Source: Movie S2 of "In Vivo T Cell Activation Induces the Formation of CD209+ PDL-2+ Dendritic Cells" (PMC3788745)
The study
The authors activate T cells in living mice, mainly by injecting an anti-CD3 antibody into the footpad, and study the dendritic cells (DC) in the draining lymph nodes. They compare DC that carry the surface lectin CD209, used as a marker of monocyte-derived DC, with DC that lack it (conventional DC).

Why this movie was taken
It is part of the basic description of the two sorted DC populations; Movie S1 shows the CD209+ cells and this one the CD209- cells. Lymph node cells were taken about 18 h after anti-CD3 injection, sorted by flow cytometry, plated in medium on coverslip-bottom chamber slides and imaged straight away. There is a single panel, in transmitted light (differential interference contrast, DIC), greyscale; no fluorescent marker is shown. One frame every 10 s for 20 min (120 frames), played at 100 times actual speed. No clock is printed. Scale bar 20 µm.

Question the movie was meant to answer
What do freshly sorted CD209- DC look like, and how do their shape and surface behave over time?

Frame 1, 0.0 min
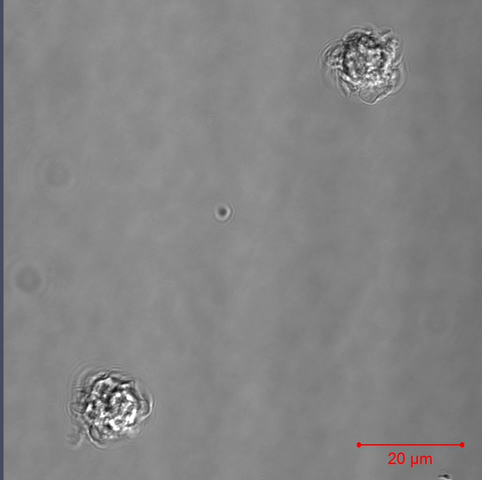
These two cells are CD209- conventional dendritic cells, taken from a lymph node about 18 h after anti-CD3 activated the T cells there. In the node, dendritic cells present peptide on MHC molecules to T cells. From work on other dendritic cells, their thin membrane sheets (veils or ruffles) are known to be built by Rac- and Arp2/3-driven branched actin, and they enlarge the surface that can touch passing T cells or take up fluid. Sorting strips away the tissue network and the neighbours, so the movie asks which shape and surface activity these cells keep by themselves.

At the start, both cells are compact, about 15-16 µm across including their projections, and neither has long dendrites or a leading edge, as expected for cells just dissociated, sorted and plated. Their surfaces are nonetheless far from smooth: folds and rounded, thin-rimmed lobes stand out all around the granular cell bodies. A small, blurred tuft lies just outside the lower cell's lower-left margin; it could be debris or a bit of the cell's own membrane. The folds are probably actin-supported veils, though one still image cannot distinguish sheets from pressure-driven blebs. The cells lie tens of micrometres apart, so contact between them is not shaping either surface. DIC contrast shows dense, vesicle-like texture inside but identifies no organelle or activation state.

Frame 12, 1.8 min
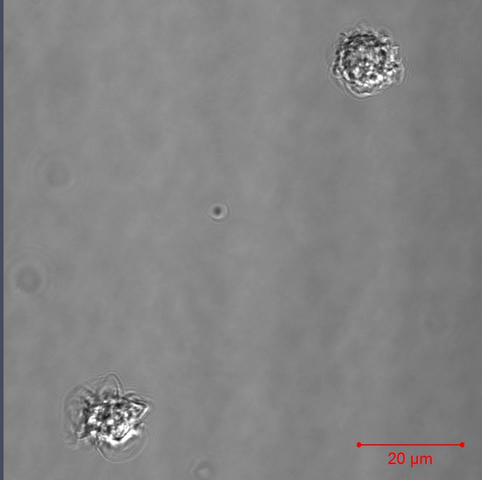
The lower dendritic cell is throwing out large, thin veils on several sides at once, so the sorted cell can remodel its surface within a minute or two without any T cell touching it. A flap on its right flank becomes angular and straight-edged by about 0.7-1.0 min, then narrows to a folded point. A petal-like sheet rises from the top, and broad, almost transparent sheets spread at the left and below, reaching roughly 4 µm beyond the granular body. The sharp corners, folds and growth over tens of seconds favour actin-supported sheets over pressure-driven blebs, though the rounded lower lobe remains ambiguous. Granular cytoplasm stays out of the sheets, and the body looks more compact. The body also slips about 2 µm toward its lower side, mostly within the first minute; with sheets on all sides and no dominant front, this could be settling as easily as crawling. The protrusion itself is probably local, unpolarised actin assembly.

The upper cell does the opposite: its left and lower lobes draw in, leaving a rounder outline with short ruffles, and its body stays put. Some apparent loss could be sheets leaving focus, but the two cells are clearly not synchronised.

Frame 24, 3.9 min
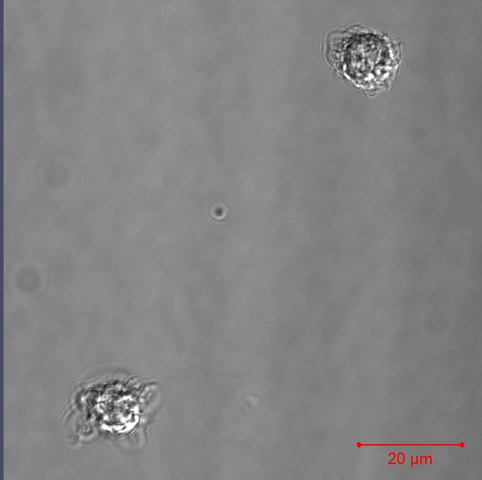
The dendritic cells are recycling their veils: old sheets fold and are withdrawn while new ones form elsewhere, so each cell stays ruffled although no single veil is permanent. On the lower cell, the top petal narrows into a finger-like fold by about 2.5-2.9 min, then shortens and is gone by 3.9 min, a life of roughly two and a half minutes. The pointed right flap collapses and a looped flap replaces it higher on that flank. The lower lobe also draws in, leaving faint folds, while the left veil persists but crumples. Sideways folding before withdrawal again suggests a flexible sheet more than a bleb, probably losing its actin support by disassembly and retrograde flow, though tilting out of focus could add to the apparent loss.

The upper cell now reverses its earlier withdrawal, extending a rounded sheet about 2-3 µm from its upper left from 2.2 min, largely in place by 2.9 min and still present at 3.9 min. From about 2.3 min the lower body reverses its first slip and moves some 2 µm back toward its starting position, while the upper body stays put, so neither cell has yet travelled anywhere overall.

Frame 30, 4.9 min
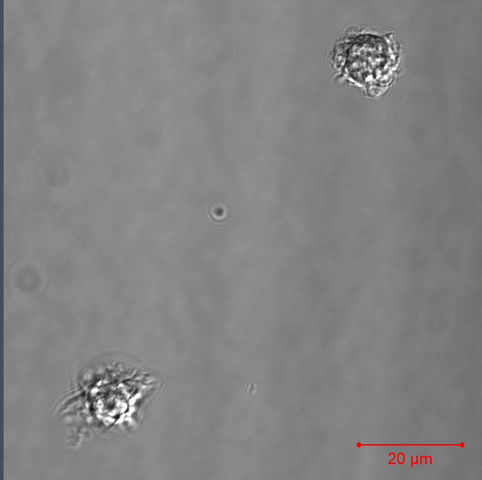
The lower dendritic cell keeps reshaping existing veils while building new sheet at another site. A broad, nearly transparent veil advances about 2-3 µm over its top, with short ruffles crowding behind the rim, probably through new branched-actin assembly. The looped right flap narrows from about 4.2 min into a straight-edged, pointed fold. The crumpled left veil gathers into straight ridges running outward from the body, clear by 4.4 min. Such ridges suggest a sheet under tension, perhaps held at its edge by the coverslip, or bundled actin within it; DIC cannot separate these. The body moves about another 2 µm toward the side where the new veil advances, roughly 4-5 µm since it turned at about 2.3 min, so slow crawling becomes possible. The small tuft beyond the lower left stays exactly where it was, as if stuck to the coverslip.

The upper cell withdraws its upper-left sheet, mostly by 4.5 min, leaving short ruffles and a small lower lobe. That gives the sheet a life of roughly two minutes, similar to the other cell's earlier petal. Its body stays in place.

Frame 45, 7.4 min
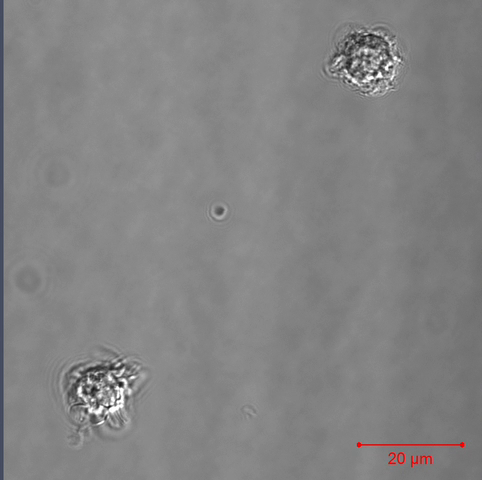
The lower dendritic cell moves its veils to new sites while its body shifts about 2 µm toward its upper left. It has now moved some 5-6 µm away from its lower side since about 2.3 min. The ridged left veil shortens from about 5.7 min, and by 6.6 min a broad, smooth-edged sheet borders the upper-left flank instead. New actin assembly and adhesion there may be pulling the body along, but without a stable front this is at most weakly directed crawling. The tuft at the lower left stays put, so the shift is not a stage movement. It proves to have small side lobes, and the cell's veils overlap it, so any link to the body cannot be told from overlap.

The right flap narrows to a spike by 5.7 min, then broadens into a folded fan by 7.1 min, so folding need not end in withdrawal. A ribbed sheet and two thin-rimmed loops now line the underside; the loops could be curled veils, macropinocytic cups or blebs.

The upper cell stays in place, extending a pointed left projection by 6.6 min that becomes rounded, and new lobes along its top.

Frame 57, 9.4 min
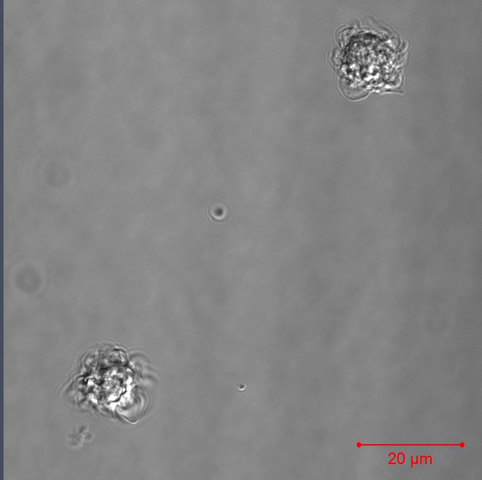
The lower dendritic cell rebuilds its veils around nearly the whole body. The body swings about 2 µm back to the right, undoing the sideways part of its last shift, yet it also moves about 1 µm further away from the tuft. It is now some 7 µm from its lowest position, so a slow displacement persists beneath the side-to-side swings. The fan narrows to a point at 8.1 min and is largely withdrawn by 8.7 min, while lobed ruffles rise over the top and folded sheets spread to the left. The two underside loops disappear by about 8.4 min; no vesicle is seen entering the body, so they give no evidence of macropinocytosis. Beside them, the ribbed sheet widens into a large veil with curved folds, probably ruffles curling back as actin assembles at the rim. As the cell draws away, open space appears around the tuft, which keeps its position and lobed shape, so it is a separate object on the coverslip, whatever its origin.

The upper cell withdraws its left projection and grows lobes below and on the right. Its rounded lower-right lobe becomes a sharp corner by 9.4 min, favouring a flexible sheet over a bleb there.

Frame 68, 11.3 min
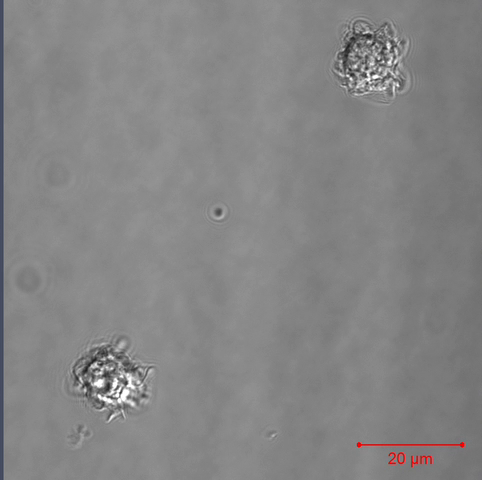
The lower dendritic cell now dismantles its largest veil, leaving narrow folds where a broad sheet had been. The curved underside veil becomes pointed by 9.7 min and straight-edged by 10.1 min, then narrows into ridges and breaks up by 10.9 min. By 11.3 min only two spikes, 2-3 µm long, remain near that site. Counting from its ribbed stage, this veil lasted about four minutes, longer than the earlier petals. The spikes are probably collapsed folds with bundled actin, though new filopodia are possible. On the right, a spike seen at 10.4 min bends into a hook and then a thin, forked fold, while the pointed left flap draws in. A smooth knob above the top is out of focus and could be a bleb or a curled veil. The body barely moves.

The upper cell withdraws its lower-left lobe and raises a rounded loop and a pointed ruffle along its top. Its sharp lower-right corner gives way to a rounded lobe by 10.9 min, so angular and rounded forms can succeed each other at one site.

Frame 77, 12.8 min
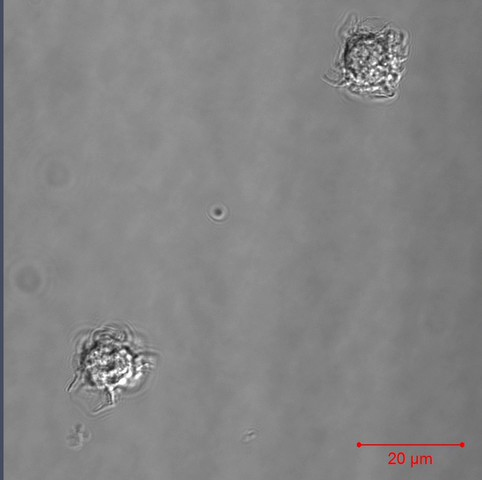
The lower dendritic cell rebuilds a veil where it had just dismantled one, so the spikes I read as collapsed folds were not an end state. The two underside spikes become one by 11.4-11.8 min, which then lengthens into a curved rib. From 12.1 min, a nearly transparent sheet spans the gap between this rib and a second spike on the left, reaching about 5 µm beyond the body by 12.8 min. The ribs are probably actin bundles or tight folds stiffening a thin, branched-actin sheet.

The body shifts about 3 µm away from the tuft, roughly half of it in the last 20-30 s, while the rib tip lags behind. This is its fastest movement so far, about 2 µm per minute, and continues the same general course, now some 11 µm from its lowest position. The veil may be gripping the coverslip, though rolling or passive drift is possible. The knob above the top gives way to stacked ruffles, and a smooth lobe of uncertain nature spreads along the lower right.

The upper cell extends a lower-left spike from 12.1 min and a taller upper-left flap, and its lower-right lobe flattens, without clear travel.

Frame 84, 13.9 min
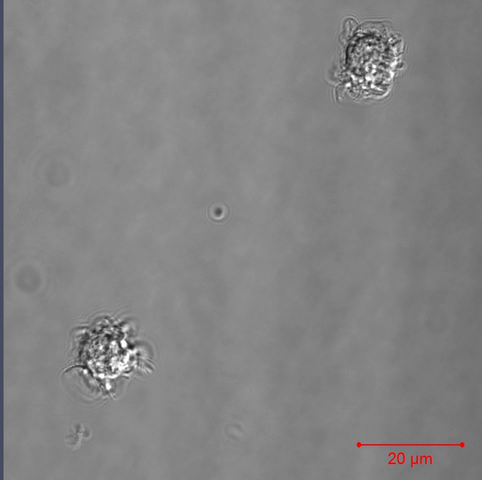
The lower dendritic cell keeps moving away from the tuft, its body shifting about another 2 µm, roughly 5 µm since 11.3 min, while the veil behind it is drawn in. The curved rib holds its length to about 13.4 min, shortens by 13.6 min and is a stub by 13.8 min. This lag followed by quick retraction resembles a trailing attachment letting go, probably with actomyosin pulling it in. Movement on one general course since about 2.3 min makes slow crawling more plausible, but rolling or drift remains possible and ruffles still surround the body. The left spike swings outward into an arched rib, with part of the thin sheet still below it.

The smooth lower-right lobe folds into a bright ridge by 12.9-13.1 min, favouring a sheet over a bleb, and a rounded lobe with fanned folds replaces it. A loop on top, clearest at 13.1-13.4 min, then collapses; it could be a macropinocytic cup, but no vesicle is traceable.

The upper cell draws in its lower-right corner, broadens its lower-left spike into a flap and rounds its upper-left flap, without travelling.

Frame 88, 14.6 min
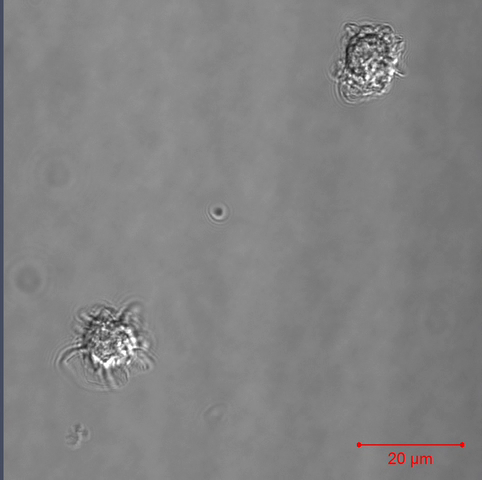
The lower dendritic cell spreads its trailing veil again while its body moves a further 2 µm or so away from the tuft, roughly 7 µm since 11.3 min and about 15 µm since it turned at about 2.3 min. The arched left rib lengthens and thickens, and from 14.3 min a thin sheet fills out beneath it. By 14.6 min this is a broad fan with radial ridges, probably folds or actin bundles bracing branched-actin membrane.

About half of the shift comes in the last 10 s, and the fan's outer edge moves with the body. That weakens my reading of the veil as gripping the coverslip. The stationary tuft rules out a stage shift. A loose particle nearby drifts partly the same way, but it wanders back and forth and made no such advance between 11.3 and 13.9 min, while the cell moved steadily, so a shared current explains the course poorly. A sudden lurch could still be rolling or the release of a weak attachment. A flap also lengthens on the upper right, and ruffles still crowd the top, without one clear front.

The upper cell draws in the rounded flap at its upper left, rounds its lower-left flap into a lobe and extends a thin spike on the right from 14.3 min, while its body stays put.

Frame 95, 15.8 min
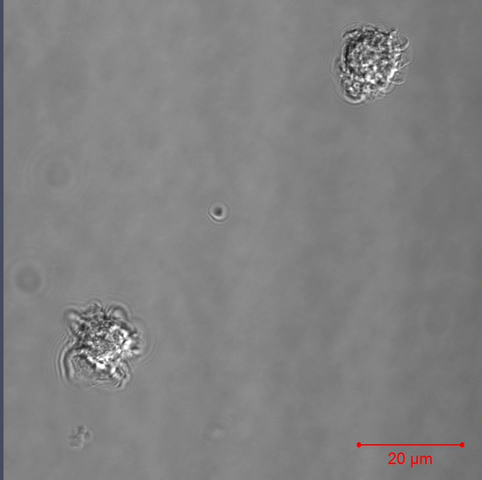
The lower dendritic cell pauses in its movement away from the tuft and instead edges about 1.5-2 µm sideways, keeping nearly all the distance already gained. The loose particle now drifts in a different direction, which weakens a shared fluid current as the explanation for this step, though small passive movements remain possible.

The trailing veil persists while its support is rearranged. Its left rib swings downward and thickens, clearly by 15.5 min, and its central ridges gather toward the right border, leaving a thin sheet framed by two folded edges. The veil is probably bending and bundling along its margins. The lower-right flap splits into spikes by 15.1 min and is mostly withdrawn by 15.8 min, while the pointed upper-right flap curls into a rounded loop, showing again that rounded outlines need not be blebs.

The upper cell stays put, narrows its lower-left lobe to a smaller, knob-like one and adds curved spikes or folded ruffles on its right.

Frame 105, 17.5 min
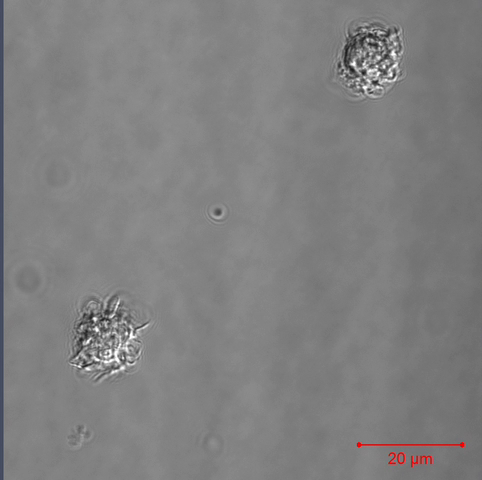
The lower dendritic cell gives up its largest veil again, and granular cytoplasm now fills much of the space it occupied. The veil and its thick left rib hold until about 16.3 min. By 16.6 min the rib draws in, and by 17.0 min granular texture reaches almost to the left margin, leaving short folds below and a pointed lower-left corner by 17.5 min. The body has moved only about 1 µm, so it has probably spread or rolled over its own veil rather than crawled; ruffles folding back over the body, or a focus change, could look similar.

On the right, a thin spike appears by 17.0 min and reaches about 3 µm, either a filopodium or a sheet seen edge-on. A hooked flap below it curls into loops. A ring roughly 2 µm wide inside the lower body could be a macropinosome, but its formation is not traceable.

The upper cell merges its right-hand spikes into lobes by about 16.6 min, then draws them in with its lower-left knob, becoming rounder.

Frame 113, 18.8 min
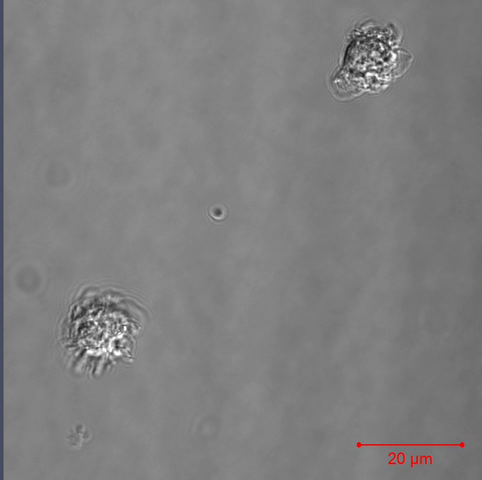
The lower dendritic cell again spreads veils on opposite sides, over its top and beneath its body, so the loss of its largest veil was another turn of the cycle. A nearly transparent sheet already bridges the top and the right-hand spike by 17.6-18.0 min. As it becomes a broad hood with concentric folds by 18.7 min, the spike disappears, so it was more likely a stiffened or folded sheet margin than an independent filopodium. Below, short folds lengthen from 18.0 min into a fan with radial ridges, probably bundled actin or creases in a newly spread sheet. The body resumes its course away from the tuft, shifting about 2 µm upward and to the left. Its blurred edges, while the upper cell stays sharp, suggest it is lifting or tilting as it moves, which would fit rolling as well as crawling. The ring is lost by about 18.0 min, leaving its identity as a macropinosome unsupported.

The upper cell reverses its rounding, extending a broad lower-left flap from 18.0 min and a thin, pointed right-hand sheet by 18.7 min, without travelling. Opposed protrusions in both cells fit local, unpolarised actin assembly.

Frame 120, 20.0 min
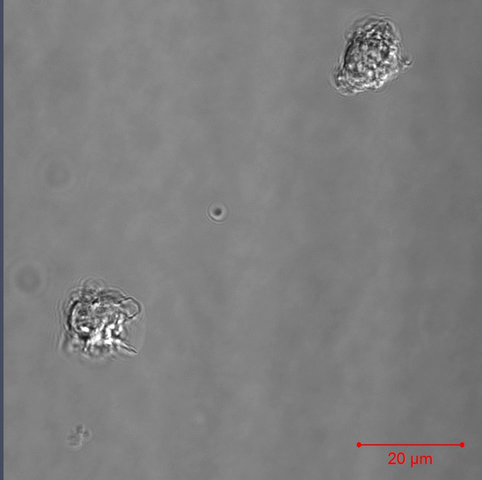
The lower dendritic cell ends the movie by folding up the veils it had just spread and opening a new one between them. The hood over its top narrows by 19.2 min, and its right end becomes a smooth-rimmed loop by 19.5 min. That origin favours a curled sheet, though a bleb remains possible. The underside fan shortens while a lower-right spike lengthens. By 19.8-20.0 min, a nearly transparent sheet spans from loop to spike, which is probably a braced sheet margin rather than an independent filopodium. The body moves about 2 µm away from the stationary tuft, and its edges sharpen, consistent with the earlier tilt reversing.

The upper cell narrows its right-hand sheet to a spike by 19.2-19.5 min and then a small knob, and draws in its lower-left flap, without travelling.

Over 20 min, both isolated cells keep remodelling veils without lasting dendrites or a stable front, so this activity needs no T cell contact at the time. DIC cannot show what drives it, or whether earlier activation in the node set its level.

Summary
Dendritic cells present antigen to T cells, and in other work Rac and Arp2/3 actin builds the thin veils that enlarge their contact surface. Here two isolated CD209- cells start compact and ruffled (0.0 min), then continually extend, fold and withdraw veils. Several veils last about two to two and a half minutes, while a larger one lasts about four (roughly 7-11 min). In the lower cell, a braced veil forms at 12.1-12.8 min, is partly drawn in by 13.9 min, respreads by 14.6 min and is lost by 17.0 min. New veils appear by 18.7 min, and another spans loop and spike at 20.0 min.

The upper cell cycles out of step and ends within about 1.5 µm of its start. The lower cell's body first slips about 2 µm toward its lower side, turns at about 2.3 min, and then moves the other way with sideways swings. It goes fastest at about 11-14.6 min (around 2 µm per minute), pauses until about 17 min and then resumes, ending about 16 µm from its start, roughly one cell diameter. Crawling is plausible, but unproven.

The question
The movie answers clearly for these two cells, but only partly for the population. Freshly sorted CD209- dendritic cells are granular and compact, with veils, folds, lobes and short spikes but no long, lasting dendrites (0.0 min). Their surfaces change within tens of seconds. Radial ridges (4.9 min), a transparent sheet between ribs (12.8 min), a folded-edge veil (15.8 min) and a loop and spike bordering a new sheet (20.0 min) show this. One cell moves and the other essentially stays put. In Movie S1, two CD209+ cells also extend and fold thin sheets and move only about 1-2 µm net, so veil activity does not set the CD209- cells apart and the travelling cell is the exception among four. So few cells cannot show what is typical of either population. DIC cannot identify actin, activation state or antigen-presenting function.

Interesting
1. The lower cell travels without a stable front while the upper cell and tuft stay nearly fixed. It may crawl weakly, or roll as its veils push on the coverslip. A steady current is a poorer explanation, because a loose particle wanders back and forth without following the cell. Displacement is certain; its cause is not. Tracking many cells on adhesive and non-adhesive coverslips, with adhesion imaging and flow beads, would separate these.

2. A small tuft lies just outside the lower cell from the first frame, stays fixed, and stands clearly apart once the cell moves off (about 9 min). Veils overlap it earlier, but no link is proven. Debris is the simpler reading; I have low confidence in shed membrane. Membrane dye with a viability marker, then electron microscopy, would test this.

3. Stiff-looking ribs border thin sheets and sometimes fold into spikes or loops (12.8, 15.8 and 20.0 min). In neutrophil-like cells, pseudopods are thin, free-standing actin sheets that need no surface to shape them and can interleave into rosettes (PMC5614560), which would fit veils on all sides here. Actin bundles may brace the veils, or the sheets may simply crease. I am fairly confident about sheet folding, less about bundles. Lifeact with membrane dye in fast 3D imaging, plus Arp2/3 or formin inhibition, would distinguish them.

